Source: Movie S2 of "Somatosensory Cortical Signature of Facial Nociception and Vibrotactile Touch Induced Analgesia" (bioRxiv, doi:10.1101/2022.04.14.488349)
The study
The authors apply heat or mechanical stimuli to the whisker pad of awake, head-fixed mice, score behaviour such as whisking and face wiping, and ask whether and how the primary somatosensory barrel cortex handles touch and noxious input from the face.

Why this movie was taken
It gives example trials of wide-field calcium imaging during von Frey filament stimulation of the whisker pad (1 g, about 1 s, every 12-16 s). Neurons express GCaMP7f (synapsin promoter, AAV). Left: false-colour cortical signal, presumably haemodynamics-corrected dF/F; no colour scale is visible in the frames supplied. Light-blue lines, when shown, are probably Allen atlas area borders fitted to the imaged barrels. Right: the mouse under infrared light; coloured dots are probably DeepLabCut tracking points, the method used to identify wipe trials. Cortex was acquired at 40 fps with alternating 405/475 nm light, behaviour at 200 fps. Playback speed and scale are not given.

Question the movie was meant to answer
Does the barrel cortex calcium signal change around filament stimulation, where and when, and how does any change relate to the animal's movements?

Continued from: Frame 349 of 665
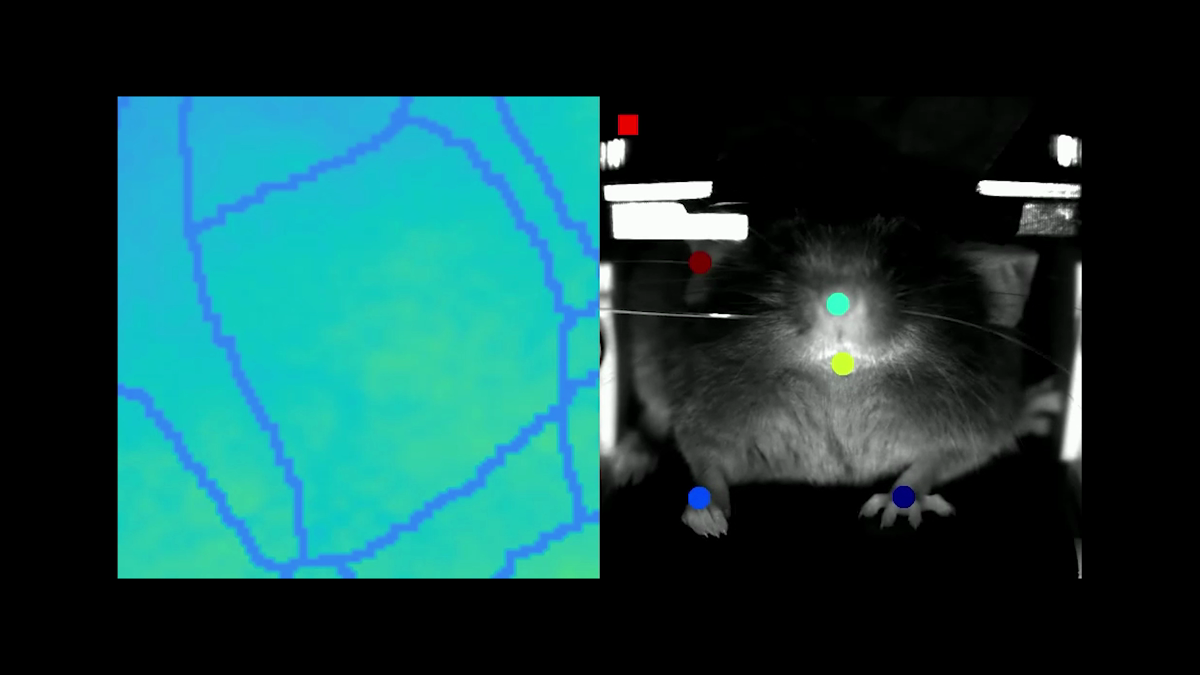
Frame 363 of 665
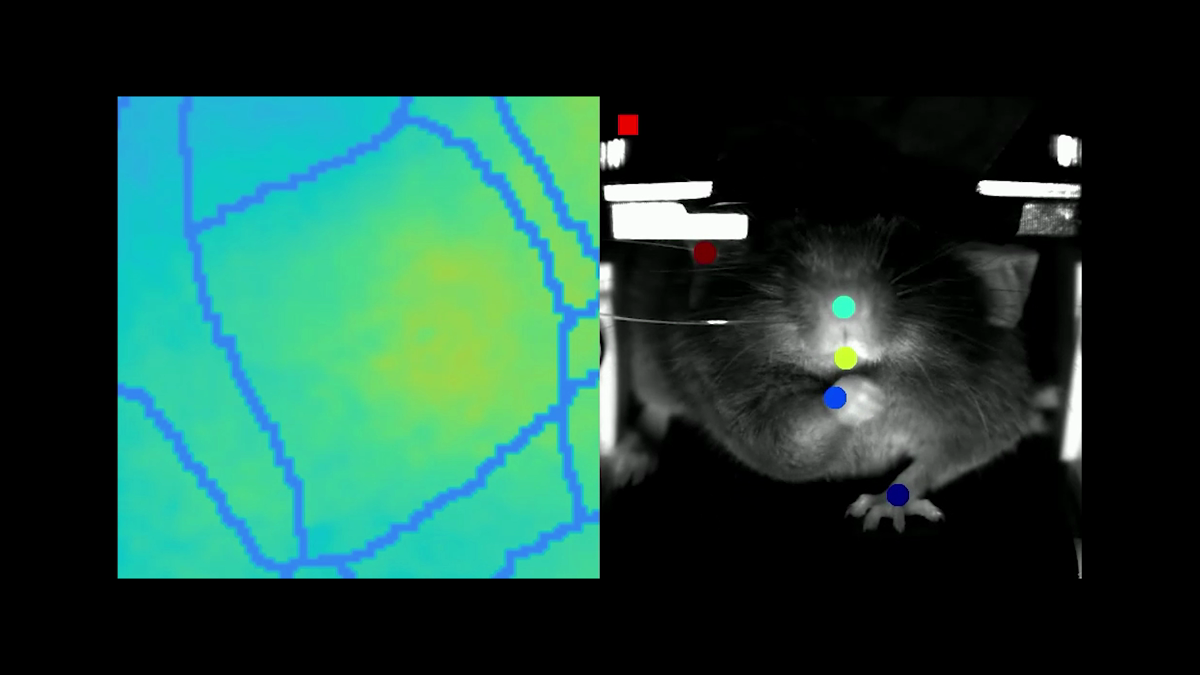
The mouse wipes again, and the barrel cortex was again active first. GCaMP7f signal brightens in the inner, lower barrel field while both forepaws are still down. The paw on the stimulated side then lifts quickly, reaches the lower muzzle and sweeps below the mouth toward the midline; the other stays planted. Wipe feedback therefore can't have started the response, and the earlier postural shift now looks more like preparation. Whiskers on the opposite side swing before the lift, so whisking could contribute to the early brightening.

During the stroke the signal climbs further. Its focus grows upward along the inner barrel field, and areas beyond that border brighten, while the area at the top stays low. The filament remains across the pad, so continued touch, paw contact with lower-face skin and whiskers, and indicator lag could all add to this. The brightening beyond the border may include limb cortex driven by the moving paw, but I can't identify those areas here.

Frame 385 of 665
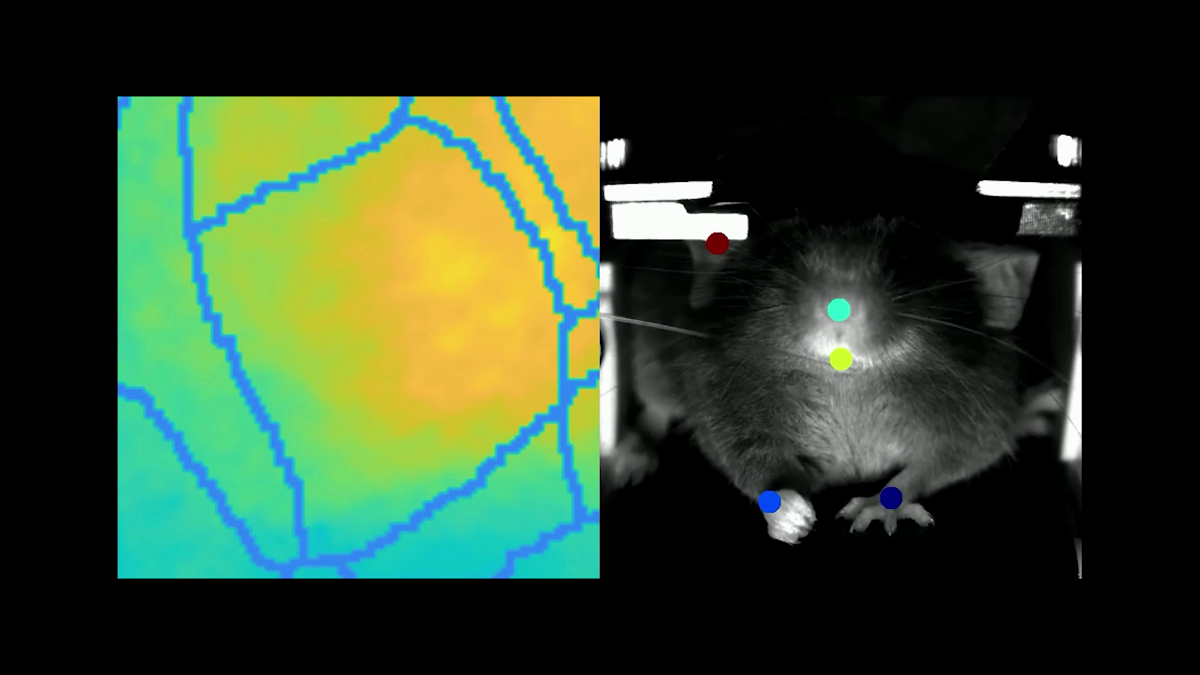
The mouse strokes its face a second time, this time reaching the filament. The forepaw draws back from below the mouth, then swings up over the whisker pad, pushing the filament upward, and sweeps down past the mouth. Fine hairs, probably whiskers, stretch from muzzle to paw on the downstroke, and the filament is dragged along before springing back beside the cheek. The other forepaw stays planted. The first stroke had left the filament in place, so repeating the stroke higher on the face may be an adjustment that persists until the object is dislodged; two strokes can't establish that.

Barrel cortex activity grows without a break through both strokes. GCaMP7f signal climbs only gently while the paw draws back, then faster from the moment it meets the pad, through the downstroke and after the paw drops. The inner barrel field and areas beyond its inner border rise most; the area at the top joins late, while tissue below the lower border stays low. Whisker deflection by the paw probably adds a strong trigeminal volley, seen with indicator lag. Forelimb feedback and arousal may explain the spread. The continued rise after the stroke again argues against slow decay alone.

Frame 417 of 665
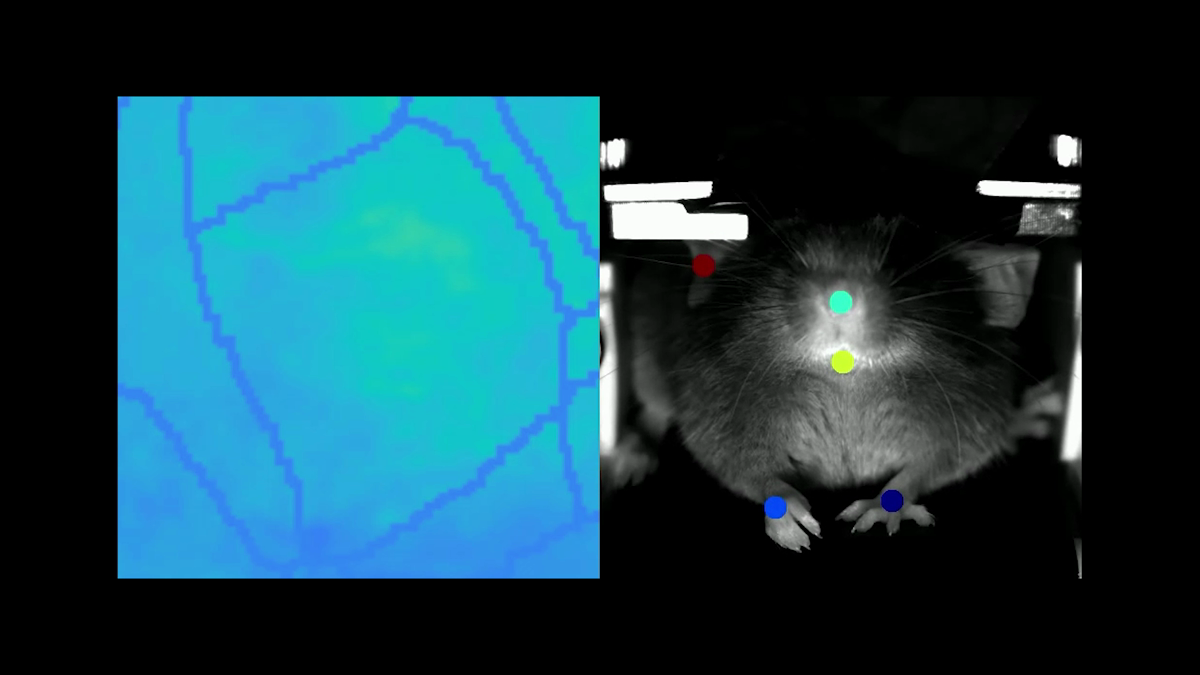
The barrel cortex response peaks once the wiping paw has settled, then collapses. GCaMP7f signal first keeps climbing while the forepaw opens, dips and comes to rest, with its focus consolidating in the upper inner barrel field and spreading into the adjoining area at the top. It turns over as the filament withdraws beside the cheek, slowly at first and then steeply across the whole window. Simple indicator decay should be fastest at the start, so the early slowness suggests that neurons remained active for a while; the display scale makes this tentative. Loss of trigeminal input and falling arousal probably combine.

The lower inner border fades early, leaving a thin crescent in the upper inner field, perhaps the most strongly driven whisker representations. The nose lifts and the opposite whiskers change position as the decline begins, so facial movement alone doesn't sustain this response. Whisker movement then dies away during the steep fall, and no further stroke follows.

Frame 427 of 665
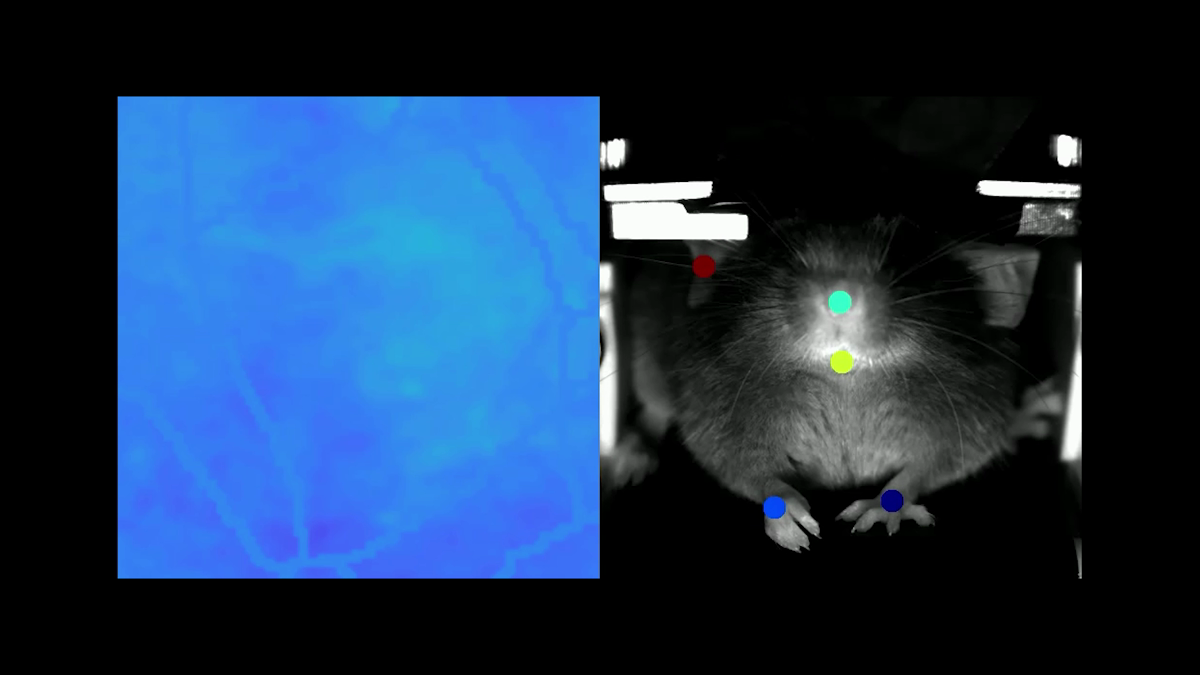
The barrel cortex is rapidly losing the activity that outlasted the second wipe, while the mouse stays still. GCaMP7f signal falls through the barrel field and neighbouring areas together, so a shared component is probably ending, such as arousal-linked or whisking-related drive, on top of lost trigeminal input. Both forepaws rest open, the nose barely moves and no filament is visible at the pad. The fall therefore needs no new posture or touch, although fine whisker movement can't be excluded.

What remains shrinks in place: a weak band across the upper field, and a small separate focus lower down, with a dimmer centre and outer side between them. These could be the most strongly driven whisker or skin representations, or spots with more indicator. Tissue near the lower border is now lowest, much as in the first trial's decline; an undershoot or uncorrected blood-volume change could be starting there.

Correction: the upper crescent was not the only remnant, since the lower focus persisted too.

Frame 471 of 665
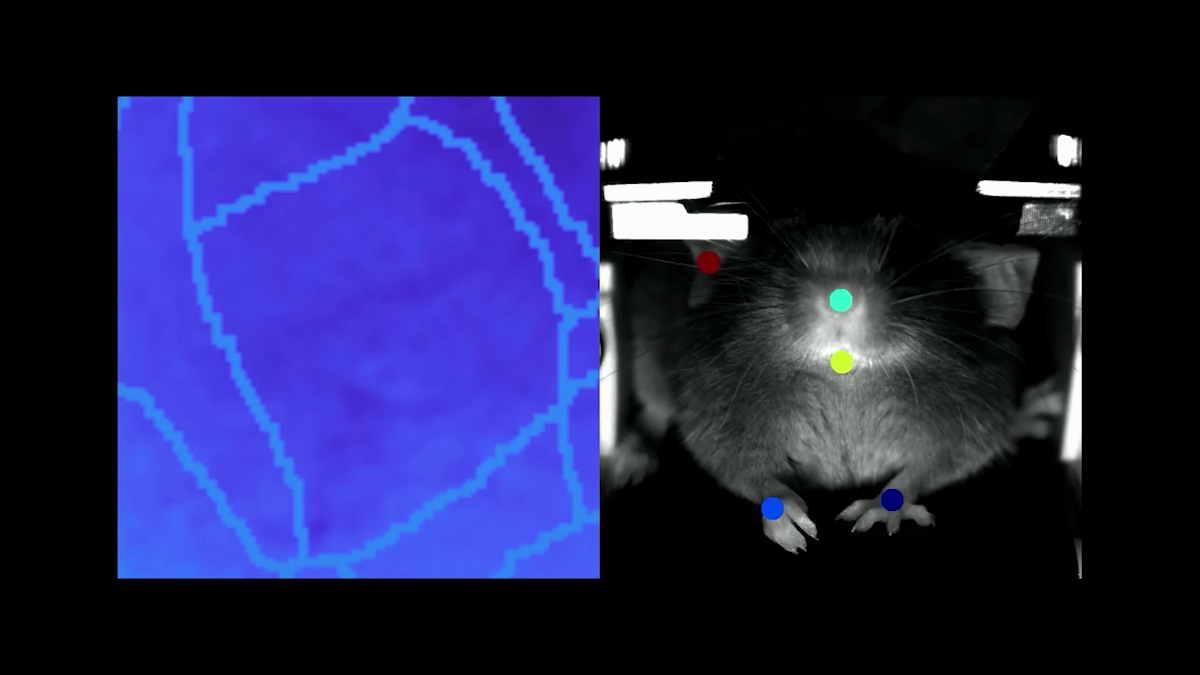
The barrel cortex has now shed the second response and settled into a low, nearly even state. GCaMP7f signal drops steeply at first, then only creeps down. That slowing is what calcium clearance and indicator unbinding would produce once drive has gone, unlike the sustained activity inferred around the peak. The upper band and the lower focus fade where they are, leaving slight unevenness and no sustained rebound like the first trial's.

The mouse holds both forepaws open and still, with only a slight shift of the nose and the tracked point beside the face; no filament appears at the pad. Cortex and behaviour are therefore both quiet, though fine whisking can't be excluded.

The lowest signal ends beyond the upper inner border, and a faint dark line crosses the field. The line is probably a vessel with uncorrected blood-volume change, so I wouldn't call this low level neuronal suppression.

Correction: the low spot near the lower border did not develop into a distinct local undershoot.

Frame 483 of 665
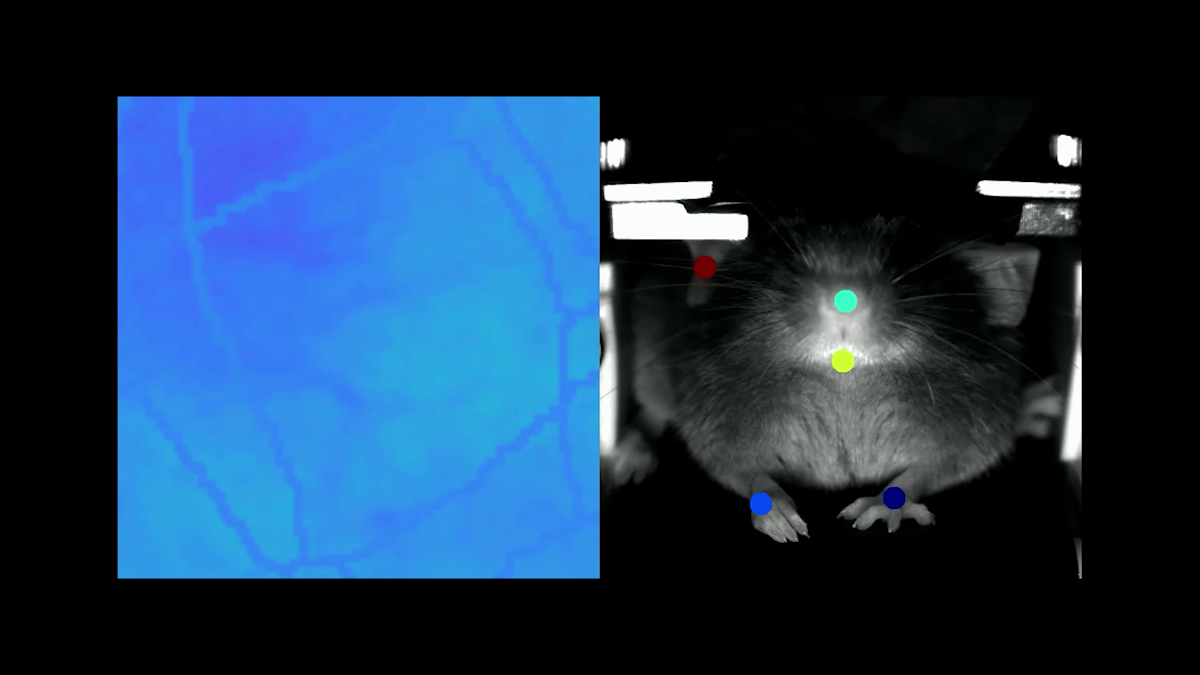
The cortex is fluctuating spontaneously, and this is the opening of a third trial rather than a fresh response in the second. GCaMP7f signal steps up just as the paw on the stimulated side, the nose and the whiskers take new positions with no visible transition. That coincidence suggests a cut, so I wouldn't read the step as a calcium event. A slight window-wide lift appears in the last moment before the cut, while the mouse is still. A smaller one closed the first trial, so it may come from how the clips were processed at their ends rather than from neurons.

Within the new posture, activity rises briefly, holds, then falls again, strongest in the inner, lower barrel field, while the upper outer side stays lower. Both forepaws stay planted, the whiskers move little and no filament is visible at the pad, so neither wiping nor contact explains it. It could be the tail of a movement made before this clip began, fluctuating arousal, or internally generated cortical activity; some correlated blood-volume change may remain. Pre-stimulus activity can therefore favour the same region that brightened in the second trial, so location alone can't identify a touch response.

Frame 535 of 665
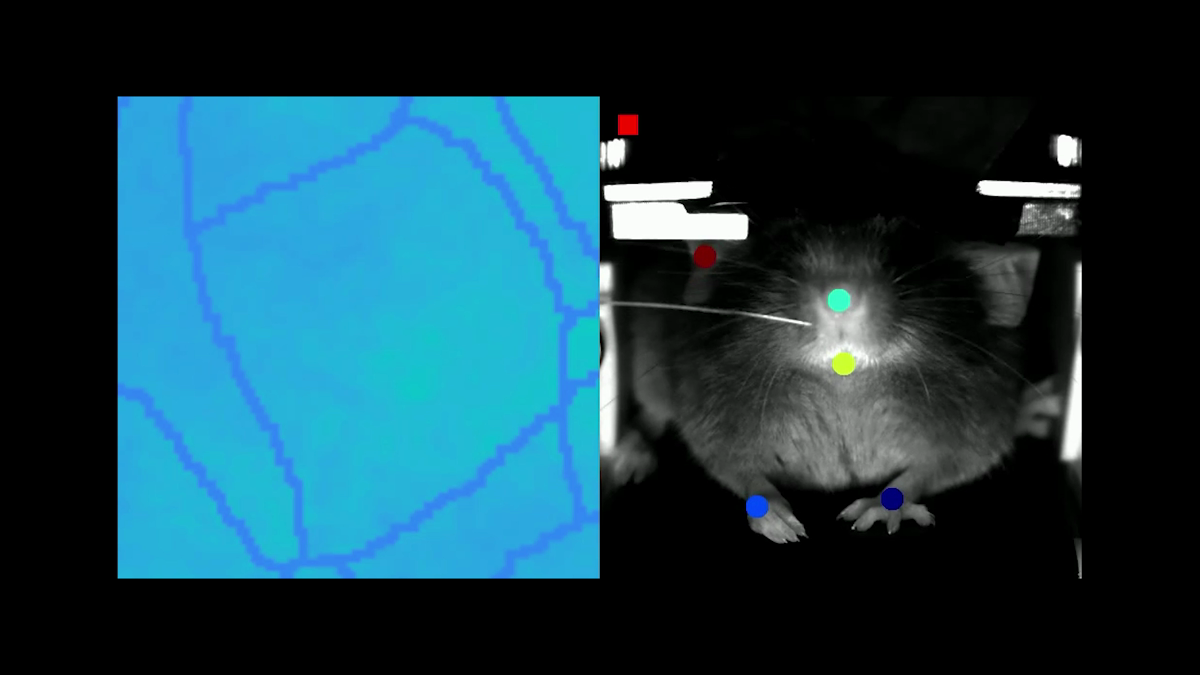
The cortex enters a third response after its spontaneous activity has ebbed. GCaMP7f signal sinks across the whole window to a low, even floor while the mouse sits still. It then lifts slightly, first and most in the area at the top of the map, beginning just before the stimulus marker comes on, with no filament in view and the whiskers almost still. A similar early rise in all three trials makes chance fluctuation unlikely. Arousal or a cue from the approaching device fits better, though imperfect alignment of the recordings remains possible.

The whole window then climbs as the whiskers on both sides start to move, at about the moment the filament comes into view. By the time its tip lies on the whisker pad, activity is up everywhere and highest in the inner, lower barrel field, as expected when trigeminal touch input adds to a widespread drive. The filament is only gently bowed, so force is probably still building. Whiskers on the opposite side have swung to a new position and the nose has shifted toward the stimulated side, so whisking probably contributes. Both forepaws stay planted, which excludes a wipe as the trigger.

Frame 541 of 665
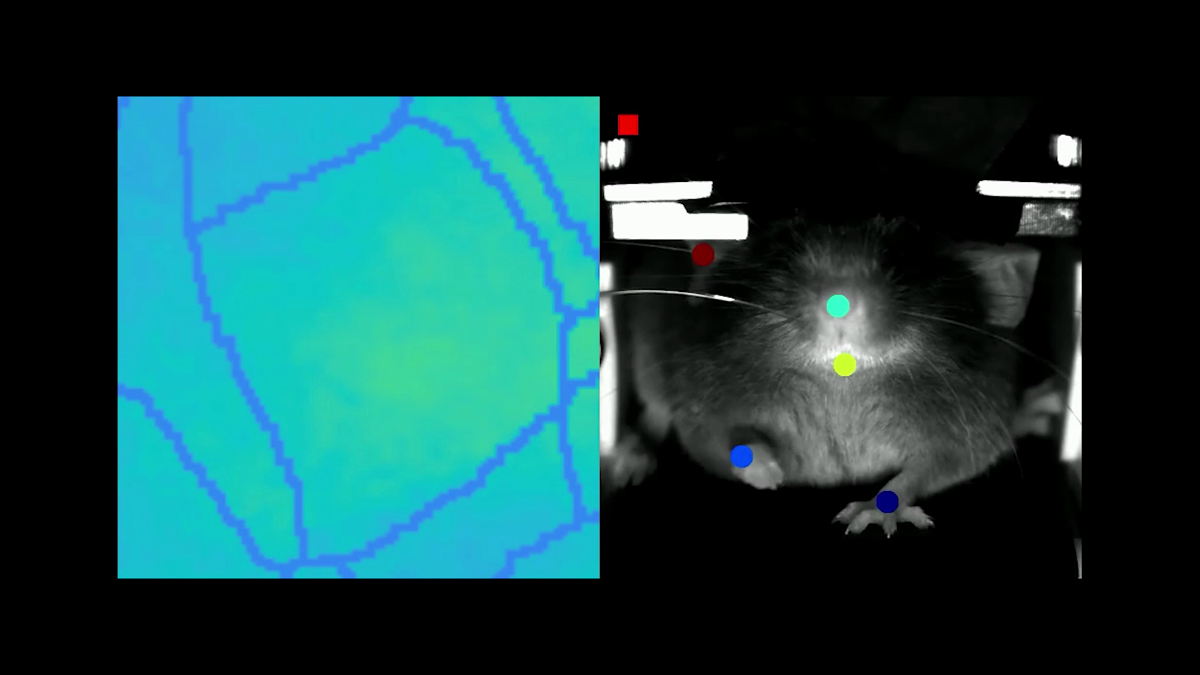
The barrel cortex response to touch takes off, and a third wipe appears to be starting. GCaMP7f signal steps up sharply in the inner, lower barrel field just as the filament bows more strongly against the whisker pad, while both forepaws are still down. Growing force probably recruits more trigeminal afferents, and the thalamus relays that volley. The focus then spreads upward through the inner field and across its inner border, while the area at the top of the map stays lowest, as in the second trial.

The paw on the stimulated side first extends slightly, then lifts and is held curled against the lower chest, still well short of the face; the other stays planted. Paw contact with whiskers therefore can't explain this rise, though forelimb feedback may add to its later spread. The nose shifts and the opposite whiskers swing to a new position by the time of the steep step, so facial movement remains entangled with touch. Cortical activity again precedes the lift, which is compatible with its contributing to the action but doesn't show that it does.

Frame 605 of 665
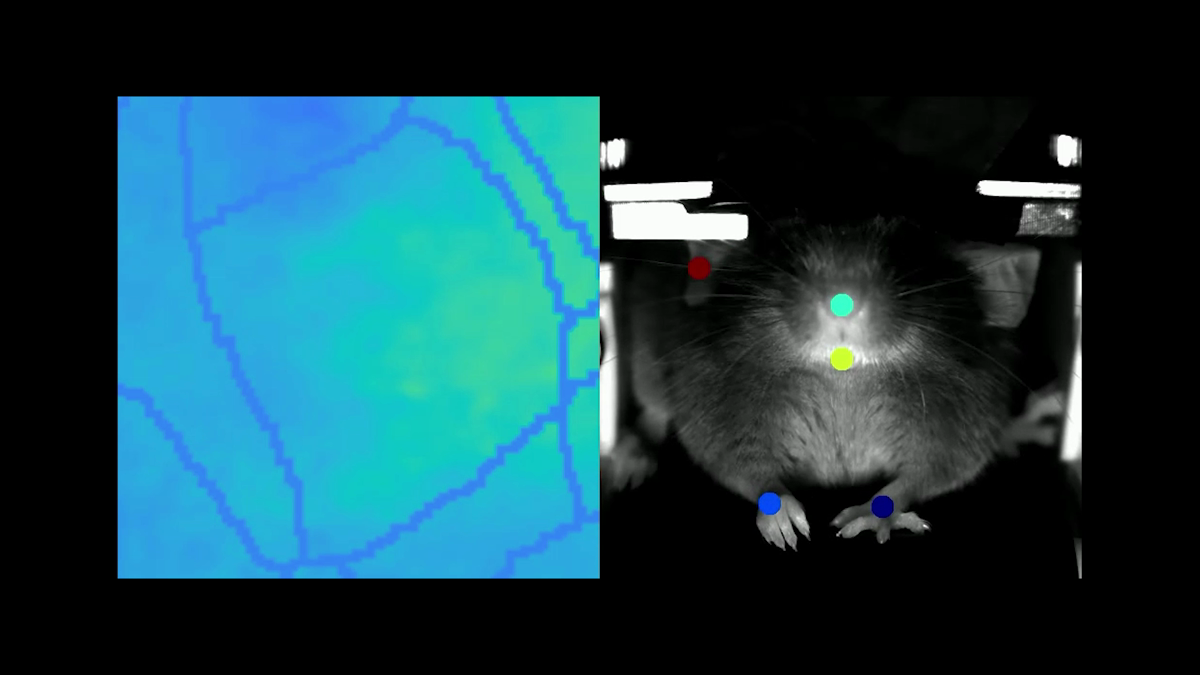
The mouse strokes repeatedly in its third wipe, and the barrel cortex responds in two waves. The forepaw first returns to its lowered position, yet GCaMP7f signal keeps climbing, peaking across the inner barrel field and beyond its upper inner border as the paw lifts again toward the face. Filament touch with movement preparation fits this wave better than paw contact.

Three strokes follow, about 0.2 s apart if the stimulus marker lasts about one second. The first two pass beside the lower muzzle and under the mouth, and the filament stays bowed against the pad. Across them the signal falls in the inner field, although touch and paw movement both continue. Adaptation to steady pressure or sensory gating during movement could cause this; an obvious loss of filament force doesn't fit. On the third stroke the paw meets the muzzle just as the filament straightens and begins to withdraw, then sweeps past the midline. A second peak builds as the paw lands, probably from skin and whisker deflection plus the filament's release, seen with indicator lag. The filament leaves after the marker goes off, so the device's own withdrawal, not just the paw, may have freed it. The signal then collapses as the paw settles outward, lingering in the inner field.

Correction: the first lift was aborted or preparatory; the wipe began with the second.

